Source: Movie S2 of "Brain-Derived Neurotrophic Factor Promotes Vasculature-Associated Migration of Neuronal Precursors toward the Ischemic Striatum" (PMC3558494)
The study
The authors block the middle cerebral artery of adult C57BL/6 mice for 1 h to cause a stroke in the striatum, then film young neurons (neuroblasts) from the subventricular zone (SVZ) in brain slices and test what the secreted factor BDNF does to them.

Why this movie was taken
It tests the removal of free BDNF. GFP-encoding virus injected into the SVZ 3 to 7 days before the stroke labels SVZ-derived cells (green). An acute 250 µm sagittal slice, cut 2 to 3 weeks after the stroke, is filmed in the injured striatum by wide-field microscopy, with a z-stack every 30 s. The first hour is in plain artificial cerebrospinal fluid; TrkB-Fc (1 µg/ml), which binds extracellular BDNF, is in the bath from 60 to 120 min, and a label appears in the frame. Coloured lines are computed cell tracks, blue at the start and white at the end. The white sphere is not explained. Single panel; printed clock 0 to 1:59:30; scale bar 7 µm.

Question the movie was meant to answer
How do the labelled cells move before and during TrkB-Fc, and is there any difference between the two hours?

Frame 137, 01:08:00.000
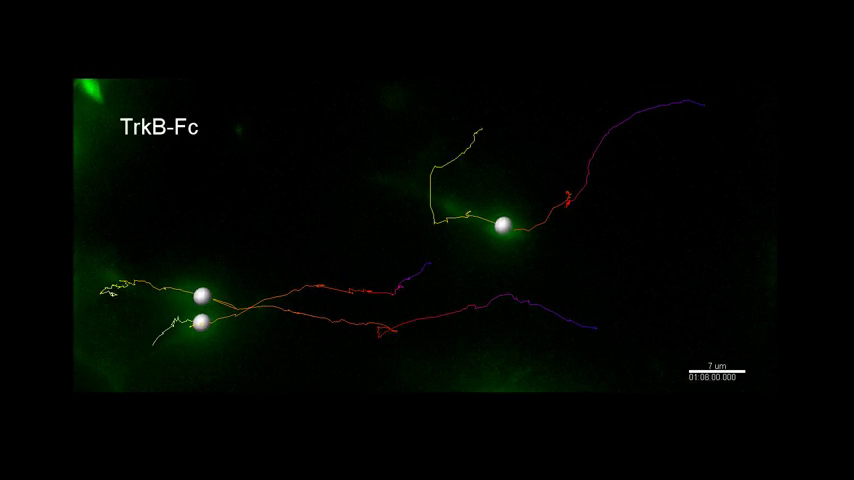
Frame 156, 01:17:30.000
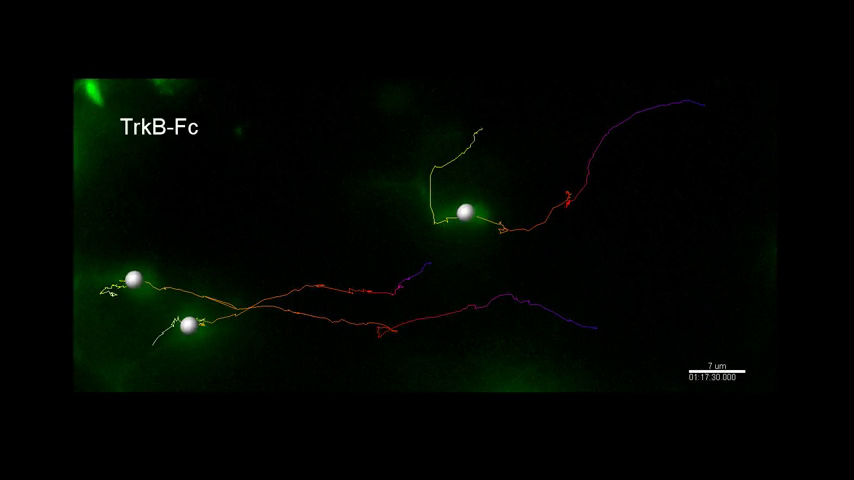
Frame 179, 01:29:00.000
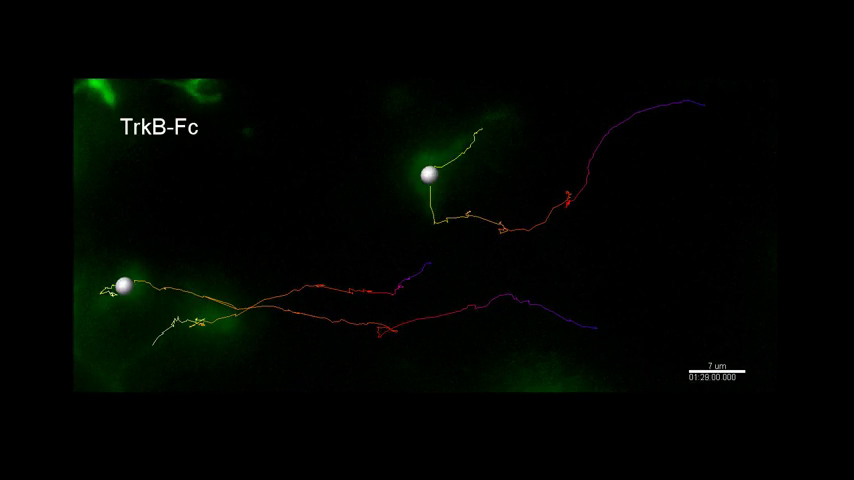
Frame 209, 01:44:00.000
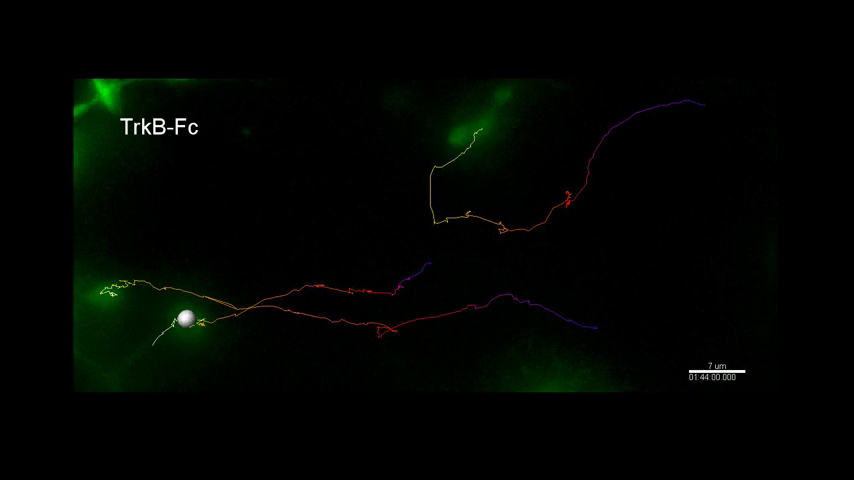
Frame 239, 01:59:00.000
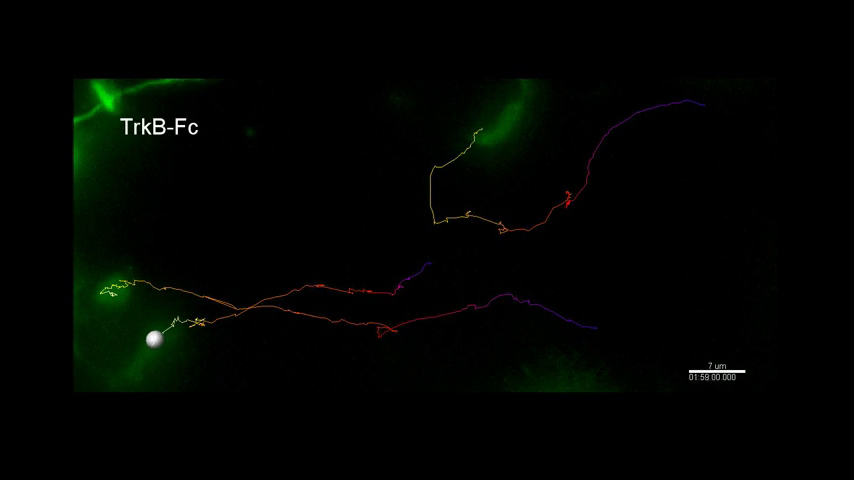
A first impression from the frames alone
Protrusion continues while the soma fails to follow for about 33 min, then the soma follows the waiting process. From about 68 to 101 min the soma gains almost no ground, while GFP stretches forward, slides back, and a thin process about 10 µm long appears in a new direction. The soma restarts at about 102–104 min and goes along that process. The stall is longer than any baseline pause (about 17–20 min at most). Nuclear translocation and process outgrowth use partly separate machinery in migrating neurons (established knowledge). Inference: low BDNF, a narrow gap or weak adhesion uncouples the two, and the stalled cell uses the time to select a new route.

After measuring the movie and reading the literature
Stalled young neuron probes, then its body follows
One young neuron in a stroke-injured brain slice stops for about half an hour with a thin strand already lying ahead of it and then slides along that strand, which fits the ordinary stop-explore-go behaviour that the source paper describes and that its two other movies show, for longer, without BDNF removal.

Young neurons from the subventricular zone move in bouts: they rest, probe with a leading process, then pull the cell body along it. The question was whether one neuroblast, filmed while TrkB-Fc removed free BDNF, showed something beyond this. The deciding test for a drug effect, an IgG-Fc movie, is not available, so cause is untested.

The pause is real. Along its route the lower cell's GFP peak gains only 1.6 µm between frames 133 and 205 (about 66 to 102 min); within that time it goes forward, slides back about 3.5 µm and comes forward again. It then moves about 7 µm along a strand by the end. First-hour pauses of the three cells, within 2 µm, were 17 to 20.5 min at most, so the first reader's comparison inside this movie holds. Two of the three cells pause longer in the drug hour; the upper cell does not.

The 'new direction' does not hold. Profiles across the lower-left strand show nothing clear up to frame 120, a peak by frames 121-128, and a peak in every later block, with a sideways shift of only about 1 µm. The strand was laid down at about 58-64 min, before the stall, and then stayed. My earlier kymograph suggested fading; that was a fixed-line error. Which cell owns the strand is uncertain, because the two cells merge and their tracks cross at 60-66 min and the strand joins another labelled structure at the image edge.

The reader's own test was whether equally long stalls with active processes occur without the drug. They do, in two of two movies. In Movie S1, with no drug named, a soma stays within 1.5 µm for 70.5 min, withdraws one process, grows another in the opposite direction, and follows it. In Movie S3 a soma stays within 2 µm for 78.5 min, including the plain-medium hour, and leaves about 10 min after the BDNF label appears; the far end of its strand may be a growth cone or a second cell. BDNF loss is not needed for process and body to separate.

The paper says so directly: resting cells extend and retract the process, it stabilises, and the soma is translocated toward it (Fig. 6A). It also reports that TrkB-Fc lengthens stationary time slightly, and a separate study found longer immobility in the healthy stream.

I infer one example of the paper's exploratory rest, perhaps lengthened by TrkB-Fc. The proposed machinery was not imaged. Low interest.

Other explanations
1. TrkB-Fc lengthened this rest (about 0.4, compatible with the best explanation). For: 2 of 3 cells pause longer than in their first hour; in the paper TrkB-Fc gives 52.77% displacement and 104.2% stationary time, n = 15 cells. Against: 1 of 3 cells does not; one movie, drug confounded with time and place; an IgG-Fc movie, the needed test, is not available.
2. Low BDNF specifically uncouples process from soma (about 0.05). Against: the same separation occurs without BDNF removal in 2 of 2 movies.
3. The stall is used to select a new route (about 0.07). For: the strand is strongest late in the stall and shifts about 1 µm. Against: it is there by frames 121-128 and never leaves.
4. The strand is another cell's or a scaffold (about 0.25). For: it joins a labelled structure at the left edge; two cells merge nearby. Against: it was absent until the pair approached.
5. Tracking or focus artefact makes the stall (about 0.05). For: no sphere for about 15 min. Against: raw GFP also shows it.

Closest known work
PMC3558494 (source, opened): same cells, same rest-explore-stabilise-translocate sequence, same direction of TrkB-Fc effect; only this one cell's pause is left, which adds nothing general. PMC4324876 (opened): TrkB-Fc in postnatal RMS slices leaves neuroblasts immobile longer with lost directionality; differs in healthy RMS, and no process-soma delay in the passages read. PMC7556871 (abstract only): stationary and migratory phases of RMS neuroblasts. PMC7642122 (abstract only): leading-process branching and nucleokinesis in cortical interneurons under JNK inhibition.

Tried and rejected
Automatic linking lost the lower cell at the merger and was redone. Drift correction from a small spot failed, as the search jumped between features; no drift claim is made. S3 radii in a check used a wrong bar value (8 µm); the bar reads 5 µm (10.8 px/µm) and a check replaces them. The fixed-line kymograph suggested that the strand faded; the cross-profile rejected that.

